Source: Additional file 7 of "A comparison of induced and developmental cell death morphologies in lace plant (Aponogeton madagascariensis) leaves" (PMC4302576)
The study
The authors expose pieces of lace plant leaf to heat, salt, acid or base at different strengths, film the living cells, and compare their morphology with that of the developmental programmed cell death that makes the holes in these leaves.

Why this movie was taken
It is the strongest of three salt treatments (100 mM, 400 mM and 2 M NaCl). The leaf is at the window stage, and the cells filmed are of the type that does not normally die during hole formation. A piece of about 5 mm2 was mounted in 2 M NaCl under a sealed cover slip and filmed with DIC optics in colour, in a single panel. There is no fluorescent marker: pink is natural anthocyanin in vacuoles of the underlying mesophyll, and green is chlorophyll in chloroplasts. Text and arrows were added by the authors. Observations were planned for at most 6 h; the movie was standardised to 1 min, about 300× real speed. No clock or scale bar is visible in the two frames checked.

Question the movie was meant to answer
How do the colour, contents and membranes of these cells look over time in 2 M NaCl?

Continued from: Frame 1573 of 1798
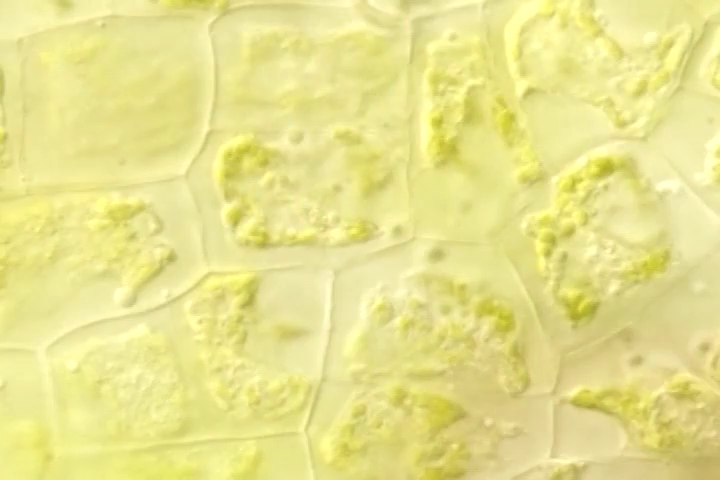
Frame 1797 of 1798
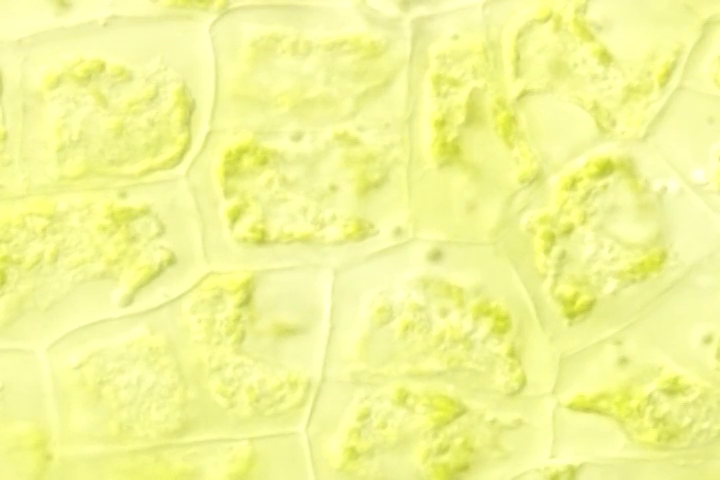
One late cell, at the upper left beside the left-patch cell, collapses early in these 37 minutes. It stays smooth and evenly tinted for about the first three minutes; over the next five or so it becomes a granular protoplast rimmed with chloroplasts and set back from the walls, and then it holds that form. This is slower than the far-left cell's abrupt change, but the outcome is the same. Its tonoplast probably failed, letting cytoplasm and sap mix as the plasma membrane drew in. A focus change cannot explain much of it, because most neighbours keep the same sharpness throughout.

The last anthocyanin tint, near the lower right-hand cells, fades over roughly the first nine minutes. Leakage is likely, but the whole field brightens toward saturation, which prevents a clean reading.

Elsewhere the failed protoplasts barely move, and the right-hand cell keeps its clear compartment. No protoplast has swollen back to its wall by the end. Walls and pigmented chloroplasts thus outlast the organised vacuoles, though the exact time of death remains unknown.

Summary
Leaf cells stay firm because the vacuole presses the plasma membrane against the wall. Salt at 2 M draws water out, and these cells are already plasmolysed in the first frame. Times assume the stated 300× speed (about 10 s per frame). For roughly 80 minutes, outlines change only slowly. Between about 80 and 130 minutes, rounded vesicles appear in many cells, probably from folding or reorganising internal membranes. Anthocyanin, which lies largely in the underlying mesophyll, fades first in the left patch (about 80 to 115 minutes) and later in the right (little left by about 3 h 30 min). By then the right-hand cell's vesicles have given way to granular contents, which the authors mark as tonoplast collapse. By about 4 h, the left-patch and right-hand protoplasts have pulled further from their walls. I suspect leaking vacuoles cost these cells solutes and water, and that membrane attachments then gave way. Other cells fail late: one at the far left abruptly near 4 h 20 min, one at the upper left by about 4 h 30 min. When the movie ends near 5 h, no protoplast has recovered its turgor, yet walls and pigmented chloroplasts remain.

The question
The movie answers this partly. Contents and membranes are clearest: protoplasts start shrunken (frame 1), fill with vesicles (701, 793), become granular as tonoplasts fail (1257), then retract again (1445) without recovering (1797). Colour is less certain. Anthocyanin tints empty gaps as well as protoplasts, so it reports mesophyll vacuoles more than the cells in focus. Its staggered loss suggests leakage, but vacuolar pH and a field-wide colour shift also contribute, strongly so in 1797. The authors' untreated cells keep theirs for six hours. The dulling in 241 is a recording fault. Chlorophyll remains visible throughout. Without a viability marker, the time of death, and whether the plasma membranes lost integrity, stay unknown.

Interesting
1. Neighbours in the same salt fail hours apart and at different speeds: the right-hand cell's vacuole collapses by frame 1257 after a slow decline, the far-left cell within about 30 seconds (1555 to 1558), the upper-left cell over about five minutes (1591 to 1621). Cells may differ in vacuolar solutes, wall attachment or salt entry. I am confident of the asynchrony, not its cause. Test: track cells with a viability dye and a sodium indicator.

2. Anthocyanin leaves different places at different times: the left patch loses more than half its excess tint by 701, while the right patch's extension under the neighbouring cell holds until about 960. Mesophyll vacuoles may leak on their own schedules, apart from the cells above them, though pH bleaching could mislead. Moderately sure of the order, less of the mechanism. Test: combine a fluorescent tonoplast marker with a vacuolar pH dye and confocal imaging through the leaf's depth.

3. A clear, smooth-edged space grows in the right-hand cell after the marked tonoplast collapse and persists to the end (1445, 1797). It could be a resealed vacuole fragment, a swollen vesicle or a cavity between clumped contents. Low confidence in its identity. Test: image tonoplast and plasma membrane markers through the cell's depth, then rehydrate it and see whether the space swells.

